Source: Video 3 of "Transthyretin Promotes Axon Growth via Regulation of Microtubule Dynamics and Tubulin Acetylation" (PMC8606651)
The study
The authors ask whether transthyretin (TTR), a plasma and cerebrospinal fluid protein, affects microtubule dynamics and axon growth in mouse sensory neurons and sciatic nerve, comparing wild-type and TTR knockout mice, with and without nerve crush.

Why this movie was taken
It belongs to the ex vivo live imaging of sciatic nerves removed from Thy1-EB3-YFP mice 3 days after one nerve was crushed; the opposite nerve was left uninjured. EB3-YFP marks the growing plus ends of microtubules, seen as moving spots (comets). The text cites Videos 3 and 4 for wild-type nerves; from the order, this is probably the uninjured wild-type axon shaft, but the file has no label and could be the crushed nerve (region distal to the crush). Single panel, spinning disk confocal, apparently shown with inverted grey levels (signal dark). The methods give 60 frames in 2 min (about 2 s per frame), but this file has 75 frames, so its timing is uncertain. No scale bar or clock is visible.

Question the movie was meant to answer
How many EB3 comets are present in the axon, and how far, how fast and for how long do they move?

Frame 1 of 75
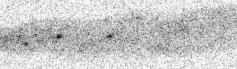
A single sensory or motor axon runs through this piece of excised sciatic nerve, its shaft filled with EB3-YFP. Axonal microtubules form a bundle of overlapping polymers, known from other work to lie mostly with plus ends toward the axon tip. They are the tracks for kinesin and dynein. EB3 recognises the nucleotide state of freshly added GTP-tubulin, so it gathers behind a growing plus end and falls off as the lattice hydrolyses GTP. A comet therefore reports a microtubule that is polymerising, while stable, paused or shrinking ones go unseen. The experiment asks how many ends are growing, how fast and for how long, and whether TTR changes this.

At this moment only a few microtubules appear to be growing: two compact EB3 accumulations stand out within the shaft, and a fainter third is a likely candidate. Most EB3 seems unbound or weakly lattice-bound, giving the axoplasm its diffuse signal, and the enlarged stretch holds only specks I cannot separate from noise. The axon is continuous here, without the beading or breaks of advanced degeneration, which fits an uninjured shaft but does not exclude a crushed nerve. One frame cannot show growth or polarity; directed movement of these spots will be the test.

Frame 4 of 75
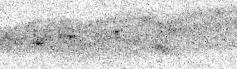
At least three microtubules in this axon are polymerising, all in the same direction. The two strong EB3 accumulations and the fainter third each advance step by step toward the enlarged stretch, which confirms the third as a comet. The axon's outline and a diffuse patch of EB3 near its margin stay roughly in place, so tissue drift cannot explain the movement. Tubulin is probably adding at each plus end while EB3 binds the new lattice and leaves the older part, so the comet moves without any EB3 molecule being carried along.

The shared direction fits the uniform polarity known for axons and suggests that the axon tip lies beyond the enlarged stretch. The leading comet covers only a little over half the distance of the other two, so the ends seem to grow at different rates. Two comets fade and then recover, more likely through noise or focus than by catastrophe, since both keep advancing. A faint spot at the axon's margin moves the same way and may be a fourth growing end.

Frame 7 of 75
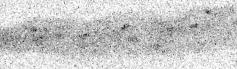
The rearmost microtubule has probably stopped growing, while the two ahead of it keep polymerising. Its EB3 cap was strong one frame after the previous view, then nearly vanished by the next and has not clearly returned. When tubulin addition stops, GTP hydrolysis removes EB3's binding sites within seconds, so a pause or catastrophe would look like this. An end leaving the focal plane could too, and shrinkage itself would be unlabelled.

The other two comets advance at every step. The leader still covers only about 60% of the distance of the one behind, so the gap is narrowing and the rate difference now looks real rather than jitter.

Two compact EB3 spots now appear in the enlarged stretch, with weaker ones in the shaft, one near where the lost comet was. They may be new or rescued plus ends, or ends growing into focus. Until they move, their polarity and growth remain unproven, but the enlarged stretch probably contains dynamic microtubules as well.

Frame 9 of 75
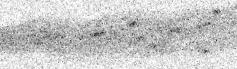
Microtubules in the enlarged stretch are also polymerising, which settles the question left open in the last note. Both compact EB3 spots there advance at each step in the same direction as the shaft comets, so this axon now shows at least four growing plus ends with one shared polarity.

Growth rates still differ between neighbours. The rear shaft comet and the inner one in the enlarged stretch cover similar distances, while the shaft leader again manages only about 60% of that and the spot at the margin about three-quarters. Since these ends share the same axoplasm, local factors such as bound MAPs or lattice state probably set the pace, rather than overall tubulin supply.

The leader's EB3 weakens and recovers while it keeps advancing, so this is not a catastrophe. The weak spots near the lost comet have not persisted, giving no support for rescue. A fainter shaft spot beside the leader also moves forward, probably a fifth growing end, and a new EB3 spot near the opposite margin of the enlarged stretch is still untested.

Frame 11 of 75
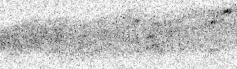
The growing population is turning over: some plus ends lose their EB3 caps while neighbours keep polymerising. The rear shaft comet advances one more step with weaker EB3, then is no longer distinct, so that microtubule may have paused, undergone catastrophe or left focus. A streak at the near side of the enlarged stretch, which scarcely moved, also blurs into the axoplasm. A single missing frame proves little, however: another comet there nearly disappeared and then returned slightly farther forward.

The faint spot beside the shaft leader advances at both steps, confirming another growing end. The leader weakens and covers only a little over a third of that distance, again pointing to local control of growth. EB3 at the margin comet strengthens as it advances. Faster growth can enlarge the cap, but better focus would also brighten it.

The spot near the opposite margin of the enlarged stretch weakens to a faint streak but edges forward at both steps, so a microtubule is probably growing along that margin too. No convincing comet runs backward.

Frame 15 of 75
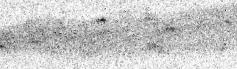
A new microtubule plus end starts to grow at the shaft margin. EB3 first gathers there as a faint spot, barely moves over the next frame, then brightens and advances. This could be fresh nucleation, rescue, or a paused end resuming growth, since the EB3 cap builds only as GTP-tubulin is added. An end entering focus would look similar, though its slow first step favours onset of growth.

A comet ahead of it along the same margin progresses unevenly, with two short steps, one long one, then a moderate one as its EB3 weakens. Changing tubulin addition could explain this, unless two neighbouring ends are being joined. A third, deeper in the axon and clear only in the last two frames, also advances.

The strong margin comet leaves the field still labelled, so its lifetime is cut short by the view. The inner comet keeps a fairly steady pace despite dimming, so its weak EB3 was not catastrophe. The faint end along the opposite margin of the enlarged stretch also keeps moving forward, at a pace similar to or a little slower than the inner comet's. The diffuse EB3 patch stays put, and I see no convincing backward comet.

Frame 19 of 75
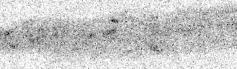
The microtubule that began growing at the shaft margin keeps polymerising. Its EB3 cap advances at all four steps at a fairly steady pace, weakens midway and then recovers, so fluctuating cap brightness again fails to predict a stop. This is now a sustained growth run rather than a brief attempt.

Deeper beside it, another plus end probably switches to growth: a compact EB3 spot appears one frame before the end, then lengthens forward. A second spot behind it, and two more near the rear of the field, are too recent or intermittent to count. All could be nucleation, rescue or ends entering focus.

Meanwhile, the strong comet near the entrance to the enlarged stretch takes two clear steps, then its EB3 abruptly becomes indistinct. Pause, catastrophe or loss of focus are possible. Farther ahead, a comet covers only about two-thirds of that step length while its EB3 strengthens, before reaching the field edge, so a brighter cap does not mark the faster end here.

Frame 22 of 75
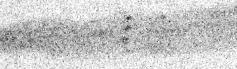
Two neighbouring microtubules now polymerise side by side at nearly the same pace. The margin plus end makes three more even steps, extending its growth run, and its EB3 cap dims once and recovers without slowing. The deeper end beside it also advances at every step, so the probable growth start in the last note is confirmed as growth, though whether it began here or entered focus stays open. Its cap is drawn out along the axon before becoming compact again, perhaps reflecting a briefly longer GTP-rich region or changing focus.

The end behind them advances one clear step, then its EB3 disperses into a weak streak; pause, catastrophe or focus loss would all fit. The two rear candidates, one deep and one nearer the opposite margin, stay faint but move forward overall, so both are probably growing ends with the same polarity. A new EB3 spot deeper in the shaft appears only at the end, too far ahead of the fading comet to be its next step. A faint margin spot farther forward probably moves with the same polarity. No clear backward growth appears.

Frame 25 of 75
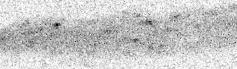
The two microtubules that were growing side by side now part: the deeper plus end polymerises ahead while its margin neighbour slows and loses most of its EB3. The deeper cap advances at every step and strengthens. The margin cap probably survives as a faint spot covering less than half that distance, so slower tubulin addition or focus loss would fit, but complete catastrophe would not if the link is right.

Behind them, a new plus end appears at the shaft margin and makes two similar forward steps while its EB3 brightens, so nucleation, rescue or entry into focus has been followed by sustained growth. The weak streak creeps forward too, which argues against catastrophe there.

The deepest spot nearly vanishes and probably resumes farther ahead, compatible with a brief pause. The forward margin spot advances unevenly, confirming growth. A spot near the opposite margin holds its position, so it may be a paused end or static EB3.

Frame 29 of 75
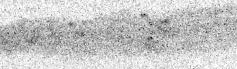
Three microtubules keep polymerising despite repeated changes in their EB3 caps. The deeper end leading the former side-by-side pair advances at every step and parts further from its margin neighbour. The deepest end takes one long step, then shorter ones while its EB3 is barely detectable, and brightens again in the last frame, still moving forward. That continuity argues against catastrophe. The rear margin end also keeps going, at a broadly similar average pace, although its EB3 weakens sharply.

The slowed margin end probably survives too: a faint EB3 spot edges forward, disappears for two frames and returns strongly, having covered less than half its neighbours' distance. A pause with resumed growth would fit, as would focus loss or a new end at nearly the same place.

The forward margin comet advances twice, then becomes indistinct, and the weak streak is also lost. The spot near the opposite margin never advances before fading, so it gives no evidence of growth. Behind all these, a weak spot deep in the shaft probably takes one forward step, a candidate new growth run.

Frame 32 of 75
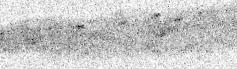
The margin microtubule that had slowed is polymerising at full pace again. Its EB3 cap weakens once, recovers, and advances at every step about as far as the end that had pulled ahead, so their separation stops widening. This favours a pause followed by resumed growth, although a new end starting nearby could look the same. Such stop-and-go growth is probably set locally, by lattice state or bound MAPs.

The deepest end reverses the contrast: it takes two shorter steps with a clear cap, then probably a longer one as its EB3 spreads out. A separate EB3 spot appears ahead of it for only one frame, so the last link is uncertain.

The rear margin end survives its dimming. Its cap spreads and almost vanishes as it moves forward, then condenses at the end into a strong spot on the same path, so dim EB3 again did not mean the end of growth. Well ahead of it, a weaker spot nearer the middle of the shaft's margin advances over the last three frames, probably a separate growing end. The forward margin comet reappears along its earlier path at about its earlier average pace, so it was probably never lost. The weak deep candidate is lost, and no backward comet is clear.

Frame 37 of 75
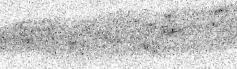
The deep shaft probably now holds two growing plus ends, one closely behind the other, where I had been following one. A paired EB3 signal persists for three frames and moves forward overall before merging into one long streak, so the spot briefly seen ahead in the last note may have been the second end. The rear spot hardly moves at first, then takes fuller steps, which would fit a pause followed by renewed tubulin addition. A single cap breaking up and lengthening cannot be excluded.

The forward margin end, a weak spot at the start, gains a strong EB3 cap and advances at every step, a sustained growth run. The end that had pulled ahead makes two more forward steps, then is lost. The rear margin end takes one full step and one short one before fading, while the weak end ahead of it moves forward twice and is lost. Pause, catastrophe or focus loss would fit each.

The recovered margin end disappears for several frames; a spot farther along its path may be its return. A faint but steady comet appears in the rear of the shaft toward the opposite margin and moves forward over the last four frames, probably a new growth run there. The diffuse patch farther along that margin stays put, and no comet clearly runs backward.

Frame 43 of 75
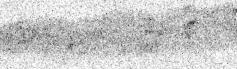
Two microtubules polymerise almost abreast, one deep in the shaft and one at the margin beside it. The deep plus end barely moves at first, then takes five fuller forward steps, which fits a brief pause followed by renewed tubulin addition. Its EB3 stretches into a long tail and later becomes compact again. The rear partner proposed in the last note is not resolved as a separate advancing end, so the two-end reading is weaker; EB3 lingering along newly built lattice could look similar.

The margin end, possibly the return of the one that had disappeared, advances at all six steps at a similar average pace, confirming growth despite its dimming.

The forward margin comet is lost for two frames. A cap then appears only slightly ahead and grows to the field edge, suggesting a pause and resumption, or a second end following behind. Farther back near that margin, a new spot makes two forward steps, probably another growth run. In the rear, the faint comet toward the opposite margin advances two more steps and fades; at the end a different EB3 spot gathers behind where it was lost and has not yet moved. No comet clearly runs backward.

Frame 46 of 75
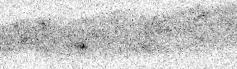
A microtubule in the rear of the shaft, near one margin, goes from barely advancing to sustained growth. Its EB3 spot takes one short step, then two much longer ones, first spreading into a trailing smear and then concentrating into the strongest cap in view. This order fits a slow or paused end resuming growth, or fresh nucleation, with tubulin addition speeding up and a larger GTP-rich cap recruiting more EB3. Improved focus could add to the brightness but not to the longer steps.

Near the enlarged stretch, the strongest earlier comet loses much of its EB3 yet moves forward at every step, shortest in the middle, and partly recovers. It therefore slowed briefly rather than undergoing catastrophe. Its neighbour at the axon edge keeps growing as well: EB3 there flares once and then fades, while the end edges forward at every step, in shorter strides than at first.

Another spot, at the rear on the margin opposite the strong comet, brightens almost in place and may be an end starting to grow. No comet clearly runs backward.

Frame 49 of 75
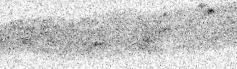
The strong rear margin microtubule keeps polymerising while its EB3 cap changes shape. It advances at all three steps, the middle one shortest, and the compact cap loosens and then draws out into a thin streak along the axon. A longer GTP-rich region would give that shape, as would movement or defocus during exposure. Continued progress argues against catastrophe.

Near the enlarged stretch, the dimmed comet first smears with little measurable advance, then takes two clear, lengthening steps as its cap becomes the strongest in view. That supports another brief slowing followed by renewed tubulin addition. At the adjacent axon edge EB3 is lost for two frames and returns only slightly ahead of where it was last seen, as expected if that growing end paused.

Farther back along the same margin, a faint spot sharpens and makes two forward steps, probably a new growth run or the return of the weak end seen there before. The rear spot that brightened in place only creeps forward before fading, so it never shows sustained growth. Diffuse deep patches stay put, and no comet clearly runs backward.

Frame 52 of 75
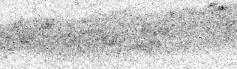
The strong rear margin microtubule keeps polymerising for two steps, the second longer, then probably slows as its EB3 cap disperses. The thin streak first condenses into a compact cap, next becomes a looser patch well ahead, and ends as a broad smear only slightly farther on. Slower tubulin addition with GTP hydrolysis overtaking the cap would give this, but so would focus loss, so catastrophe is unproven.

Near the enlarged stretch, the strongest comet advances at every step. Its shortest step comes as its EB3 dims, then it regains pace and a compact cap. EB3 at the adjacent axon edge is faint for two frames and returns about as far ahead as this comet has travelled, so the end that had paused there is probably growing at full pace again, though a new end is possible.

The weak end behind them nearly vanishes for two frames and reappears farther forward on the same line, so it is probably still growing. An EB3 spot near that margin in the rear lies close to where the earlier creeping one faded and may be the same end. The diffuse deep patch stays put, and no comet clearly runs backward.

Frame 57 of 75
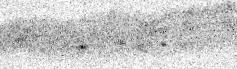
A new growth run starts in the rear of the shaft, at the margin where an earlier strong comet arose. EB3 first gathers there as a loose spot, then condenses into the strongest cap in view as the plus end takes two even steps and a shorter one. The largest cap therefore coincides with slower advance. Nucleation, rescue or entry into focus could explain the start.

Ahead of it, the microtubule whose cap had dispersed probably survives: weak EB3 edges forward, strengthens, then stalls before stepping on and dimming. This favours stop-and-go growth over catastrophe.

Near the enlarged stretch, the strongest comet becomes indistinct within two frames. The neighbouring axon-edge spot advances toward the field edge as it weakens, supporting a growing end there. Behind them on the same margin, a faint end keeps growing throughout, covering nearly half an axon diameter with little EB3. The rear spot near that margin creeps forward twice, then is lost, so any growth is brief.

A compact spot appears farther along the shaft only at the end, untested. The diffuse patch stays put; no comet clearly runs backward.

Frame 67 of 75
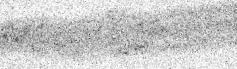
Growth in this stretch becomes sparse: by the second half of the interval only two or three plus ends can be followed. The rear margin microtubule sustains its run, with polymerisation slowing and then recovering. It advances at every view, in shrinking steps toward the middle of the interval and fuller ones at the end. The compact EB3 cap of the start disperses, recovers partly and stays weaker, so the large cap did not predict a stop. Variable tubulin addition is likely; noise and focus probably explain some of the dimming.

A second plus end grows just ahead and slightly deeper. The weak EB3 there is lost at first, reappears at almost the same place as an arc, then moves forward as a spot at a pace similar to the rear end. A paused end resuming growth would fit, as would rescue or nucleation nearby. It then draws out into a streak where it meets the long-standing diffuse EB3 patch near that margin, so its fate is unclear.

Near the enlarged stretch, the axon-edge end reaches the field edge and the faint end behind it advances a few more steps before fading. The compact spot farther along takes two forward steps and is lost, so it was probably a growing end. Deep EB3 patches hold their positions, and no comet clearly runs backward.

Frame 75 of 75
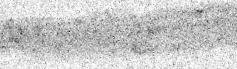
Microtubule growth is now at its sparsest. The rear margin microtubule continues its long run for two or three more steps, then its EB3 cap merges with the diffuse patch that has sat near that margin throughout. No comet emerges on the far side, so the end may have paused, undergone catastrophe or left focus; the patch itself is not the dispersed cap. The end just ahead was already lost in the same place.

A compact EB3 spot deep in the rear moves forward in several steps before blending into the stationary patch there, so its growth run is also cut off by that background. At the opposite margin, near the enlarged stretch, a cap appears late, strengthens and takes one forward step, so a growing end is likely.

The axon remains continuous and its diffuse EB3 and stationary patches are almost as strong as before, so bleaching or loss of focus is unlikely to explain the whole decline. Fewer ends may be growing as the excised nerve ages, or this may be chance in a population of few ends. Runs cut short by the movie's end, field edges, patches or focus will underestimate growth duration, and this movie alone cannot show what TTR contributes.

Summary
Axonal microtubules grow at their plus ends. EB3-YFP binds newly added lattice and leaves as GTP is hydrolysed, so each comet marks a polymerising end, while paused and shrinking ends go unseen. Within frames 1–9 at least six ends grow toward the enlarged stretch, and no comet clearly runs backward at any time, as expected for axonal microtubules with plus ends toward the axon tip (PMC9550224).

The growing population keeps turning over. Caps are lost from frame 6, and strong new runs appear near frames 13, 23, 42 and 54. Near frames 25–32 one margin end probably slows or pauses, then regains pace. After about frame 57 growth becomes sparse. The last long run, from frame 54, disappears into a stationary EB3-rich patch near frame 69, and another probable growing end shows near the enlarged stretch at frame 75. The axon remains continuous, but that does not exclude a crushed nerve. At a nominal 2 s per frame the movie lasts about 2.5 minutes, though its timing is uncertain.

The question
The movie answers partly. Usually about four to six comets can be followed at once up to frame 57, several of them faint, and about one to three afterwards. I estimate 20–25 growth runs in all, depending on how interrupted tracks are joined.

Growth is directed, but rates differ nearly twofold between ends: clear comets average about 7–12% of an axon diameter per frame, and the leader covers about 60% of its neighbour's distance in frames 4–9. Absolute distance and speed need a scale and reliable timing. Several runs last about 15–20 frames, nominally 30–40 s, and others only a few; focus loss and field edges shorten them. The axon itself shifts slowly backward, by less than a tenth of the average comet speed, so tracks need a small drift correction. TTR's effect cannot be judged from one unlabelled axon.

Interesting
Neighbouring ends change pace independently, and one probably pauses and resumes (frames 25–32). This suggests local control by MAPs or lattice state. I am moderately sure; joining two different ends could mimic it. Imaging a tubulin label with EB3 in fast three-dimensional stacks, then perturbing individual MAPs, would test it.

Cap brightness follows growth rate only weakly: over 111 single-frame steps of the clearest comets, brighter caps tend to go with longer steps (rank correlation about 0.3), yet a strong cap coincides with a short step near frame 57 and dim caps keep advancing (frames 26–31). In cultured fly axons, EB1 amount at comets also falls together with velocity (PMC8284659). Focus and noise probably hide part of the relation here. Drift-corrected volumetric intensity-speed measurements would test it.

The number of growing ends falls sharply after frame 57, while the axon's EB3 signal drops only about 4% and stationary features keep their contrast. Bleaching or defocus therefore seems insufficient. Decline of the excised nerve or chance are possible; I am confident of the decline but not of its cause. Longer recordings of several axons would separate them.

Diffuse EB3-rich patches persist throughout (frames 1, 15, 29, 49 and 75), shifting slowly with the axon's outline rather than moving like comets. They are probably fixed in the axon, perhaps thicker axoplasm, dense microtubules or lattice-bound EB3. I am fairly sure they persist but unsure what they are. A cytosolic volume marker, tubulin staining and EB3 photobleaching could distinguish these.

